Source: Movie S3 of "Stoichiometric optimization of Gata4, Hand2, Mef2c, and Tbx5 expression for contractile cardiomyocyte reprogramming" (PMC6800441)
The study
The authors use retroviruses to make mouse embryonic fibroblasts express four heart transcription factors, Gata4 (G), Hand2 (H), Mef2c (M) and Tbx5 (T), aiming to turn them into cardiomyocyte-like cells. The genes are joined in one construct by 2A peptides; their order changes how much of each protein is made. Several orders are compared.

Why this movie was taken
It is one of six movies, one per construct or mixture, used to look at calcium handling. Here the cells received the M-G-H-T construct and are filmed at day 18 after transduction. The fibroblasts come from αMHC-Cre: Rosa26-GCaMP3 mice, so the calcium sensor GCaMP3 (green, brighter when calcium rises) is made only in cells that have switched on the cardiac αMHC promoter. Live epifluorescence, single green channel, one field, 40 frames. Cells were counted with a 20X objective; the movie's own objective, frame interval and scale are not stated.

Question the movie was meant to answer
Does the calcium signal in these cells change over time without stimulation, and if so, in which cells and how?

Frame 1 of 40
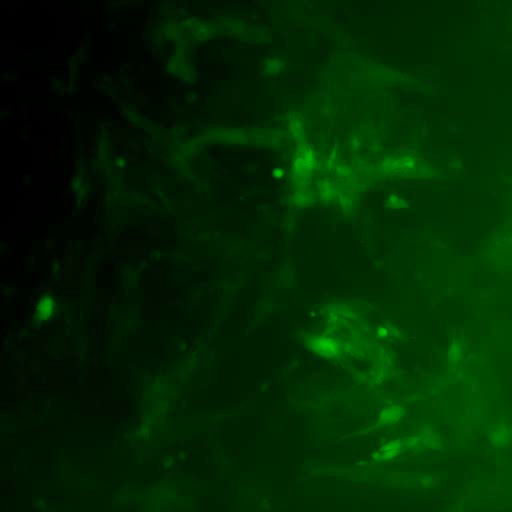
These are mouse embryonic fibroblasts 18 days after receiving Mef2c, Gata4, Hand2 and Tbx5, some of them now part-way toward a cardiomyocyte fate. Cells in which the αMHC promoter came on made Cre, which permanently unlocked GCaMP3, so the sensor records that a cell entered the cardiac programme, though not that the programme is complete or still running. In a mature cardiomyocyte, depolarisation opens L-type channels, the entering calcium triggers ryanodine receptors to release more from the sarcoplasmic reticulum, and SERCA and the sodium-calcium exchanger then clear it. The movie asks whether these cells have assembled enough of that machinery to cycle calcium without stimulation.

The reporter-positive cells are a mixed population: long, thin processes and spindle-shaped bodies still look fibroblast-like, while other cells lie in two loose clusters where contact might allow gap-junction coupling. A few compact, rounded cells are very bright, perhaps because they are thick, or stressed or dying with sustained high calcium. Brightness combines sensor amount, cell thickness and calcium, so one frame cannot say which cells are at rest and which are mid-transient; the haze over one side adds background that could mask dim cells. Cells that brighten and dim repeatedly would be the functional ones.

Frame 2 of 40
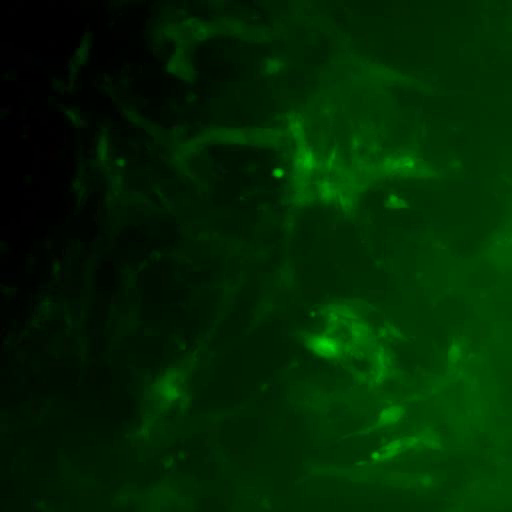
Individual cells are changing their calcium without stimulation, and not in step. The compact cell at the sparse edge of the field has lost nearly all its GCaMP3 signal, leaving only a faint trace, while a broad, spread cell in the same region has brightened around its centre. Several thin, spindle-shaped cells farther along that edge also brightened. Parts of the upper cluster dimmed, and in the lower cluster one small bright spot faded as a neighbouring area rose. Opposite changes in the same interval argue against a lamp or focus shift.

The falls probably reflect SERCA and sodium-calcium exchange clearing calcium, and the rises release from stores or entry through membrane channels, though fibroblast-type IP3 signalling could do the same. I suggested the compact bright cells might be dying; for the one that went dark, a transient now fits better, although detachment is not excluded. Other bright cells held steady, so their brightness may be mostly sensor amount or thickness. Repetition is not yet shown.

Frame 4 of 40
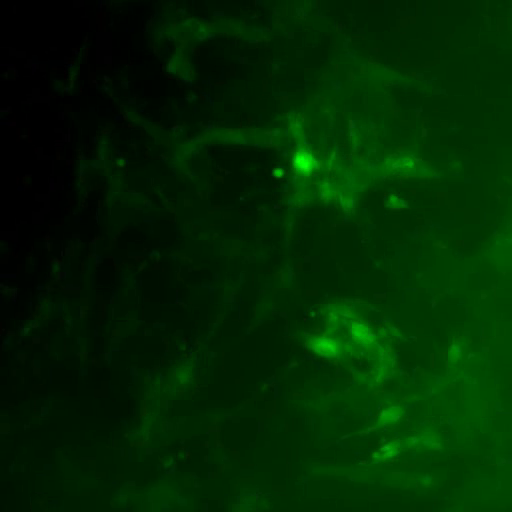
Separate cells are loading and clearing cytosolic calcium on their own schedules. In the broad, spread cell at the sparse edge, calcium kept rising for one more frame, by roughly another two thirds, as the brightest cytoplasm extended from one side of the cell to the opposite end; it then fell sharply, leaving a residual patch at that far end. This looks like a rise travelling through the cytoplasm, perhaps store release triggering neighbouring release sites, before pumps and exchangers cleared it. Two thin cells along the same edge peaked in that same middle frame and then cleared.

Meanwhile, a compact cell in the upper cluster became the brightest in the field, with nearly all of its rise falling within the last frame step. Its neighbours did not follow, so contact here gives no sign of gap-junction-coupled, synchronous activity. In the lower cluster, one cell dipped and then brightened strongly, a first hint of repetition, while the elongated bright cell beside it changed little. Without the frame interval, cardiac-type transients cannot be told from slower IP3-driven oscillations.

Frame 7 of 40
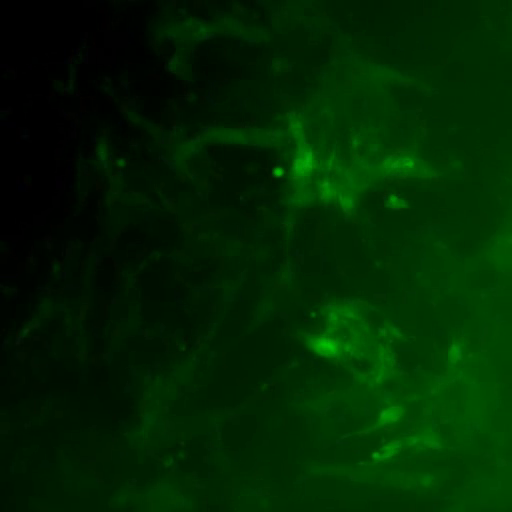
The compact cell in the upper cluster held high calcium for one more frame, then cleared about nine tenths of it in a single frame step. It has since brightened slightly in the same place, to a small fraction of its earlier peak, which may be a second, much weaker release. The loss of signal therefore looks like calcium removal by SERCA and the sodium-calcium exchanger rather than cell death or detachment. It rose mainly within one step, stayed high for two frames and fell within one, a flat-topped event rather than the slow decay typical of a cardiac-type transient, though sampling this sparse could hide the true shape.

As that cell peaked, a broad area above the cluster glowed faintly for one frame, probably a weak release in another cell. The active cell in the lower cluster shut off one frame before the compact cell did and has stayed low, so the two clusters are not pacing each other. A thin process below the upper cluster brightened briefly just as the compact cell fell; calcium may have spread into it, or it may belong to a separate cell. Two spindle-shaped cells at the sparse edge brightened one after the other. The small round body stayed steady and the elongated lower-cluster cell varied by only several percent, so a bright reporter alone does not mark strong calcium cycling.

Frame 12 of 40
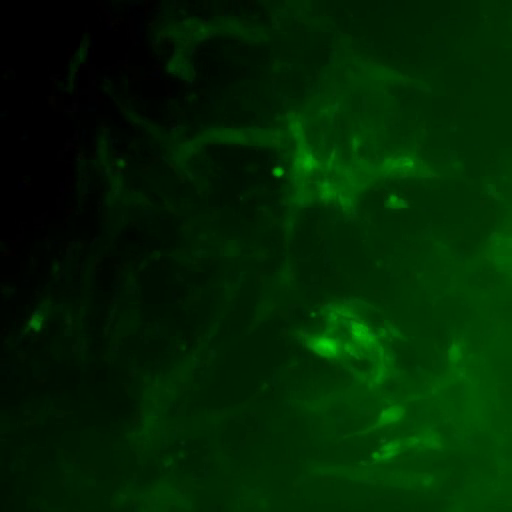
Calcium release now clearly repeats in the lower cluster. A small, intense signal there lasted one frame; as it vanished, the patch that had been active near the start rose again, so both the sites and their order match the opening sequence. This could be a local release that spreads or two independent cells, but either way the patch has reloaded and released again.

The compact region of the upper cluster cycled much more weakly: it dimmed, brightened one frame later to only about an eighth of its earlier peak, and faded, a minor release at most. As it rose, a spot just below it at the cluster's edge lit more strongly for two frames, then cleared. Calcium or IP3 may have passed between them, or one cell may have two release sites, but the rest of the cluster did not follow.

At the sparse edge, one spindle-shaped cell flashed for a single frame, and others brightened later. A small site beside the body of the spread cell also rose for two frames while the body stayed quiet. Activity is therefore recurrent yet uncoordinated, with no field-wide pacemaker. The round body remains steady, and the elongated lower-cluster cell shows no large transient.

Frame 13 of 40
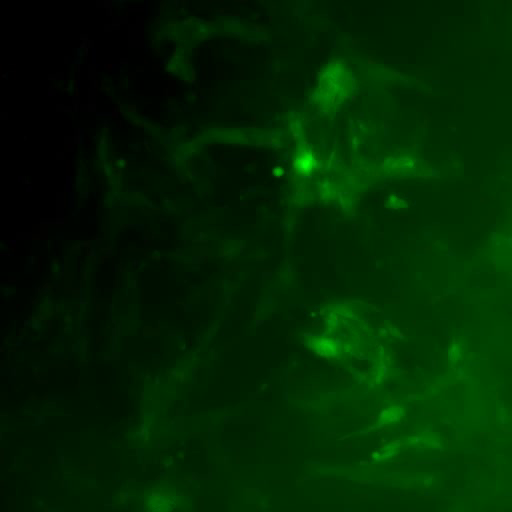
A broad cell above the upper cluster has released calcium throughout its body within one frame step, rising from almost invisible to bright. It occupies the area that glowed faintly for one frame earlier, so this is probably its second release and its first strong one. Its resting signal was close to background, so this cell carries the sensor but keeps cytosolic calcium low between events; dark areas may hide other reprogrammed cells. The abrupt, cell-wide rise is compatible with a cardiac-type transient, though an IP3-driven wave faster than the sampling would look the same.

A compact spot in the upper cluster also brightened strongly in this step, as it had around the broad cell's faint glow. Shared timing could mean coupling, but the tissue between them did not light, so coincidence remains plausible.

Elsewhere, cells cleared calcium: the broader active area in the lower cluster and two spindle-shaped cells at the sparse edge faded, while a distant cell below them rose. These opposite changes still indicate local control. The round body stayed steady.

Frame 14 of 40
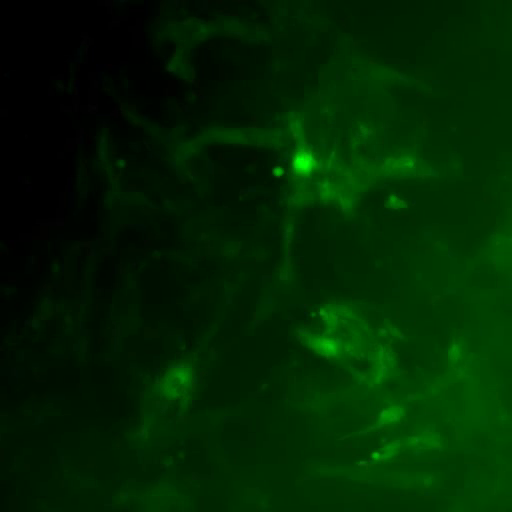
The broad cell above the upper cluster has cleared its calcium as quickly as it released it, going from bright throughout its body to near background in one step. A brief, cell-wide rise and fall is compatible with a cardiac-type transient, although a fast IP3-driven release is not excluded. The compact spot in the cluster did the opposite: its calcium kept climbing, nearly doubling its rise above rest. The two began together but their courses then parted, which weakens the case for tight coupling.

The thin process below that spot has brightened again, this time while the spot is still rising. Calcium or IP3 may be spreading into it, but a separate cell could do the same. A small site at the margin of the lower cluster also lit.

Near the sparse edge, a spread cell, probably the one active early on, has risen in a ring around a dark centre. This fits cytoplasmic release around a nucleus with little GCaMP3. The distant cell that had just risen below it has dimmed, so timing remains local.

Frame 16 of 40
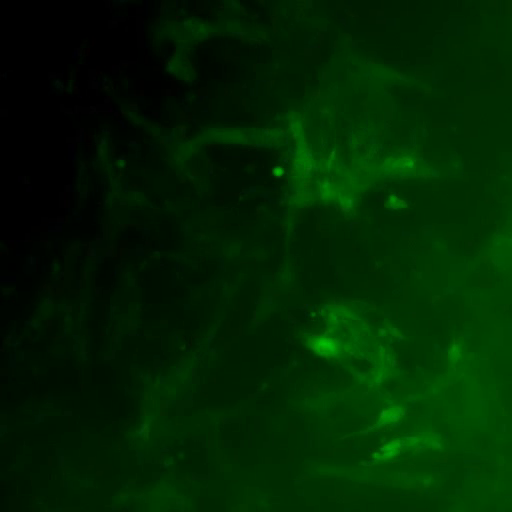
Two active cells have now cleared their calcium, at different rates. The compact spot in the upper cluster, which had climbed over two frames, fell about halfway and then to the level of the tissue around it. Rise and recovery each took about two frames, so this event lacks the fast-rise, slower-decay shape of a mature cardiac transient at this sampling; either ryanodine-receptor or IP3-driven release could produce it. The thin process below faded alongside it, which is compatible with the two sharing a cytoplasm or being coupled, without proving it.

The spread cell with the dark centre stayed high for one frame, then dropped to near its resting level in one step. It rose and cleared in much the same way early in the movie, so this is probably the same cell completing a second cycle, this time without the residual patch.

Elsewhere, a spindle-shaped cell at the sparse edge and a patch inside the lower cluster each lit weakly for a single frame, and the elongated lower-cluster cell brightened slightly with them. The round body stayed steady, so clearance was local, not field-wide.

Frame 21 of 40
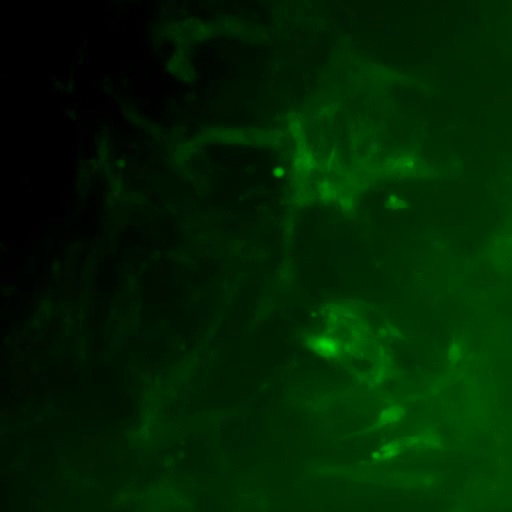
The compact cell at the sparse edge that went dark at the start of the movie has released calcium again: it rose over two frames in the same place, then cleared in one. It had therefore emptied its cytosol of calcium rather than died or detached, and its machinery could reload over about seventeen frames.

The upper cluster has also fired in sequence. Its compact spot released weakly for a single frame, and as it cleared, a patch at the cluster's lower edge and, more weakly, the area beside it lit up, then largely faded one frame later. The spot and the patch were also active together earlier, so a link looks possible, perhaps calcium or IP3 passing through gap junctions or a wave within one cell. Independent cells remain possible. The thin process below showed no comparable rise, which weakens my suggestion that it shares a cytoplasm with the spot or is coupled to it.

A patch inside the lower cluster flashed as the edge site lit, but one shared frame is weak evidence for pacing. A cell far below the clusters and a spindle-shaped cell high on the sparse edge fired later, each briefly. By the end most active cells are back near baseline, though the compact spot is very slightly raised. Clearance is therefore working, while timing remains mostly local.

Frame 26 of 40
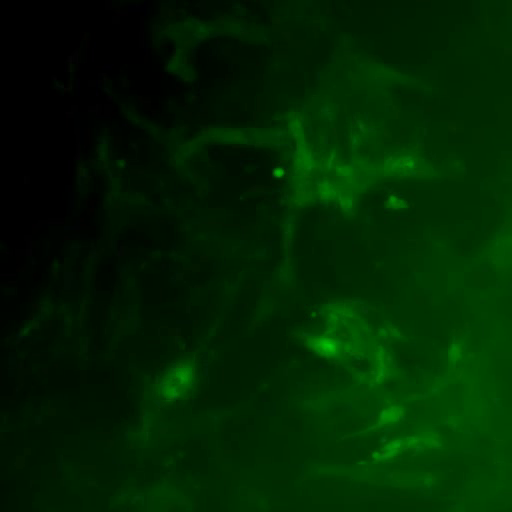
The broad cell above the upper cluster and the compact spot inside it have begun releasing calcium strongly in the same frame step for a second time. As before, the broad cell cleared within one step, while the spot kept rising to a peak, fell partway, then returned to baseline. A shared trigger or coupling now deserves weight, though the spot has also fired weakly without the broad cell, and each had waited about nine frames since its last strong event, so two similar clocks could stay in step by chance. The lower-edge patch stayed quiet this time; only the area beside it brightened as the spot declined. The thin process did not rise as the spot fell, so it does not follow every release. A patch inside the lower cluster flashed weakly as the spot peaked.

Toward the sparse edge, the spread cell has loaded calcium over two to three frames, starting on one side and extending around a dark centre that is probably the nucleus. If this is the cell active twice before, its events are about eleven or twelve frames apart, suggesting a slow intrinsic oscillator, perhaps store refilling or IP3-driven release. It shows no one-to-one timing with the cluster.

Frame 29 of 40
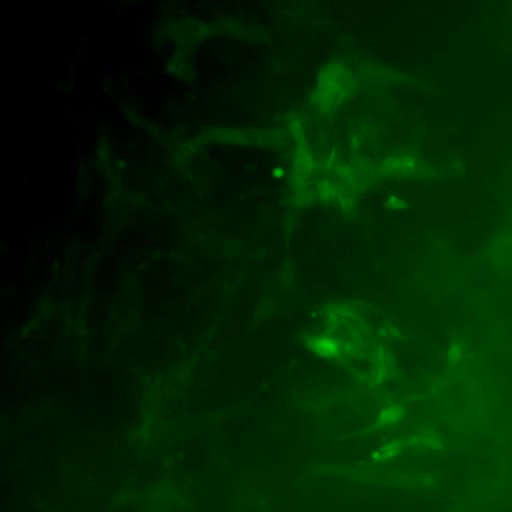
The broad cell above the upper cluster has released calcium through its body for a third strong time, rising from near background within the last frame step. No compact spot in the cluster rose with it. I had given weight to a shared trigger or coupling after two joint firings; this solo event weakens that, and the cell may have its own trigger, perhaps spontaneous store release or membrane depolarisation. Its strong events are nine and then seven frames apart, with the faint early glow eight frames before the first, so it keeps a fairly regular rhythm. The compact spot's last large events were also about nine frames apart, so their earlier joint firings could be two similar clocks briefly in phase.

The spread cell toward the sparse edge cleared almost to rest within one step. Its repeated sequence suggests an intact release-and-removal cycle, though not a typical cardiac transient.

A compact region of the upper cluster brightened modestly for one frame and a cell far below rose briefly in the same frame; the thin process brightened one frame later, as that region faded. Order alone does not show transmission. The round body remained steady.

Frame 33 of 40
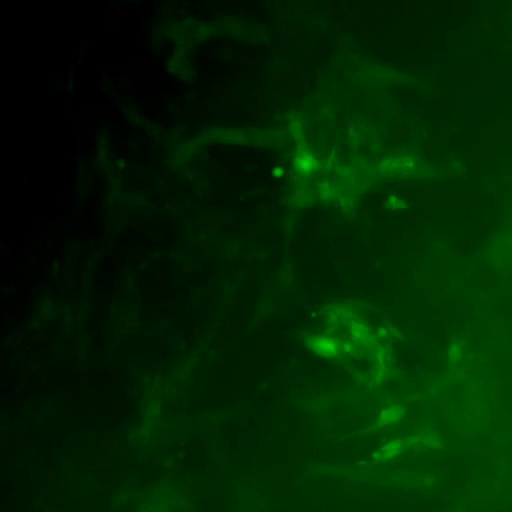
The upper cluster has activated its edge patch and compact spot again, but in the opposite order. The lower-edge patch released calcium first, building over two frames; the compact spot began to rise while the patch was at its brightest, then rose further as the patch cleared within one step, and it is still climbing. Earlier the spot led, so neither site is a fixed pacemaker. Gap junctions can pass calcium or IP3 either way, and a wave within one cell can also reverse, but two independent oscillators drifting in phase would look the same.

The broad cell above the cluster cleared within one step, as in its earlier strong events, so its removal machinery works repeatedly.

In the lower cluster, an internal patch lit as the compact spot was rising, together with a small site beside it. Last time such a patch flashed strongly it did so with the edge site, so the changed partner argues against pacing between clusters. A spindle-shaped cell high on the sparse edge flashed for one frame. The elongated lower-cluster cell and round body stayed steady.

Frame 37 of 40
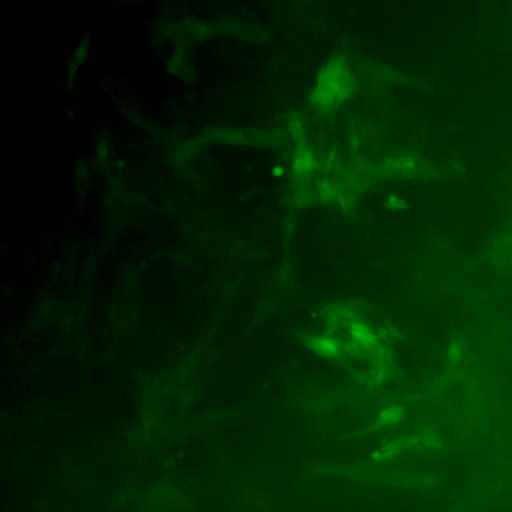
The broad cell above the upper cluster has released calcium for a fourth strong time, lighting throughout its body within the last frame step. Coming eight frames after the last, this keeps its fairly regular rhythm, and its return to near background each time means it both reloads and clears its stores. The compact spot in the cluster rose with it, but only slightly, so intermittent coupling stays possible and coincidence is not excluded.

That spot had just completed a large transient, peaking one frame into this interval with no release in the broad cell, then falling partway and reaching baseline over two frames, probably through SERCA and sodium-calcium exchange. As it fell, the thin process below brightened and then faded. This order has occurred before, but not after every release, so any link between them is unreliable.

The compact cell at the sparse edge, bright at the start and again around midway, fired a third time about seventeen frames after its second release. It stayed high for two frames, its signal extending toward one end like a travelling release, then cleared. A spindle-shaped cell higher up and the lower cluster's internal patch fired again with the broad cell, but such distant matches are weak evidence for pacing. The round body stayed steady.

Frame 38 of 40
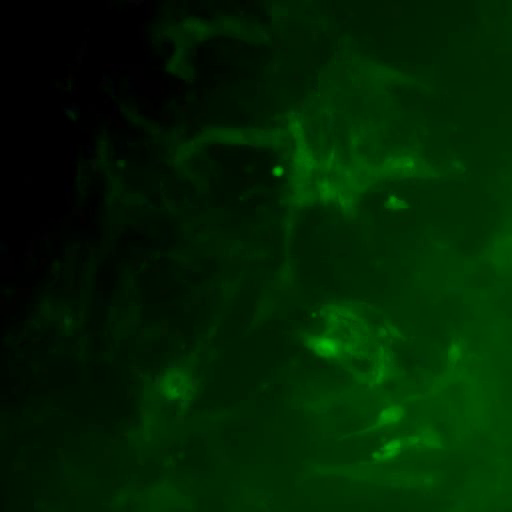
The four sites that fired together have now cleared together: the broad cell above the upper cluster, its compact spot, the lower cluster's internal patch and the spindle-shaped cell high on the sparse edge all fell within one step. The broad cell again returned to near background, ending its fourth strong release. Similar recovery does not require coupling, since several of these cells routinely clear within a frame, and the rest of the upper cluster barely changed.

As they fell, a spread cell toward the sparse edge rose in a ring around a dark centre, probably cytoplasm around its nucleus. If this is the cell followed earlier, it is its fourth event, about thirteen frames after the last began, against eleven or twelve before, which supports a slow intrinsic oscillator, perhaps limited by store refilling. A cell below the lower cluster also brightened at one end. These opposite changes argue against a field-wide dimming. The round body stayed steady.

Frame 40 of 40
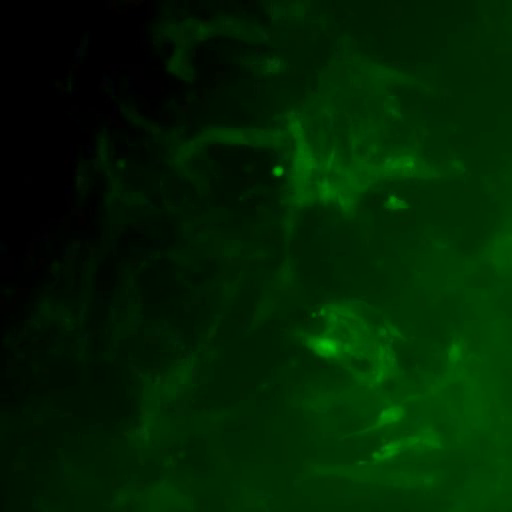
The spread cell toward the sparse edge has completed another load and fast clearance. Calcium rose for one more frame as the bright cytoplasm spread from one side of the cell to the opposite end, then fell within one step, leaving faint signal there. The repeated shape fits release travelling through the cell before pumps and exchangers remove it. As this cell peaked, the compact spot in the upper cluster flashed weakly for one frame, and both cleared together. Their earlier events did not match one-to-one, so I read this as coincidence.

In the last frame, two cells above the upper cluster lit weakly, one as a ring and one at a site that was also lit at the start, while the cell below the lower cluster had lost calcium at its bright end. The round body never cycled visibly. The elongated lower-cluster cell showed no large transient, but it flickered by several percent from frame to frame throughout, more than other bright structures; small or undersampled calcium changes could explain this.

The movie therefore answers yes: a subset of αMHC-lineage cells cycles calcium spontaneously, each mostly on its own schedule, and several at fairly regular intervals. It does not show synchronous beating, and without a frame interval, ryanodine-receptor and IP3-driven release remain indistinguishable.

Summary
In these fibroblasts, 18 days after receiving Mef2c, Gata4, Hand2 and Tbx5, past αMHC promoter activity unlocked GCaMP3, so the sensor marks cells that entered the cardiac programme, and its changes report their calcium. With no stimulus described, a subset repeatedly raised and cleared calcium. A compact cell at the sparse edge was bright at frame 1, dark by frame 2, and fired again at 17-18 and 34-35. The spread cell nearby showed four similar events, at frames 2-3, 14-15, 25-26 and 38-39, each rising over one or two frames, then falling within one step. A broad cell above the upper cluster fired strongly four times (frames 13, 22, 29 and 37) and probably faintly at 5, returning to near background within a step. The upper cluster's compact spot made four large releases, peaking at 5, 14, 23 and 34, plus weaker ones, some in sequence with a patch at the cluster's edge. A patch inside the lower cluster fired more often. The round body stayed steady, while the elongated lower-cluster cell only flickered by several percent. Release probably came from internal stores, with pumps and exchangers clearing it, but the movie identifies no channel or pump. No frame interval is given, so rates are unknown.

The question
Yes: calcium changes over time without stimulation, but only in some reporter-positive cells, each largely on its own schedule. The clearest evidence is the broad cell (rises at 13, 22, 29 and 37, each cleared one frame later) and the spread cell (rise at 14, fall by 16, repeated at 38-40). The upper-cluster spot, bright at 14, 23 and 34 and dim at 16, 25 and 36, shows recurrence within a group of cells. Opposite changes in the same step, as at frame 38, exclude lamp drift as the cause. The movie answers whether and where clearly, but how only partly: it cannot separate cardiac-type transients from IP3-driven oscillations, show contraction, or compare constructs. In other reprogrammed embryonic fibroblasts, blocking L-type channels lowered the frequency of spontaneous calcium transients (PMC4579788), but nothing here tests that.

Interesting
Several cells keep fairly regular but different intervals: about eight frames in the broad cell, nine to eleven in the compact spot, twelve in the spread cell and seventeen in the compact edge cell. This suggests local oscillators, perhaps timed by store refilling, rather than one pacemaker. In at least three of the spread cell's four events, calcium rose on one side and reached the opposite end a frame later, like a travelling release. I am fairly confident of the pattern, though each cell gives only three to five events. Timed fast imaging with ryanodine, an IP3-receptor blocker or a SERCA inhibitor would test the source.

The broad cell and the compact spot began strong releases together at 13 and 22, but the broad cell fired alone at 29 and the spot peaked alone at 34. The spot led the edge patch at 17-18 but followed it at 31-33. This could mean intermittent coupling, waves within one cell, or similar clocks drifting in and out of phase; my confidence in coupling is low. A membrane marker, gap-junction blockade and longer recordings would separate these.

Several bright structures never cycled strongly, while the broad cell is nearly invisible at rest. Lineage brightness may therefore be a poor guide to function, and still-image counts may miss active cells. Earlier work with an αMHC reporter likewise found spontaneous calcium activity in only a fraction of positive cells (reviewed in PMC3935923). I am fairly confident of the observation, though a short movie could miss rare events. Caffeine or electrical pacing, then staining the same cells for cardiac troponin T, would show whether silent cells can respond.

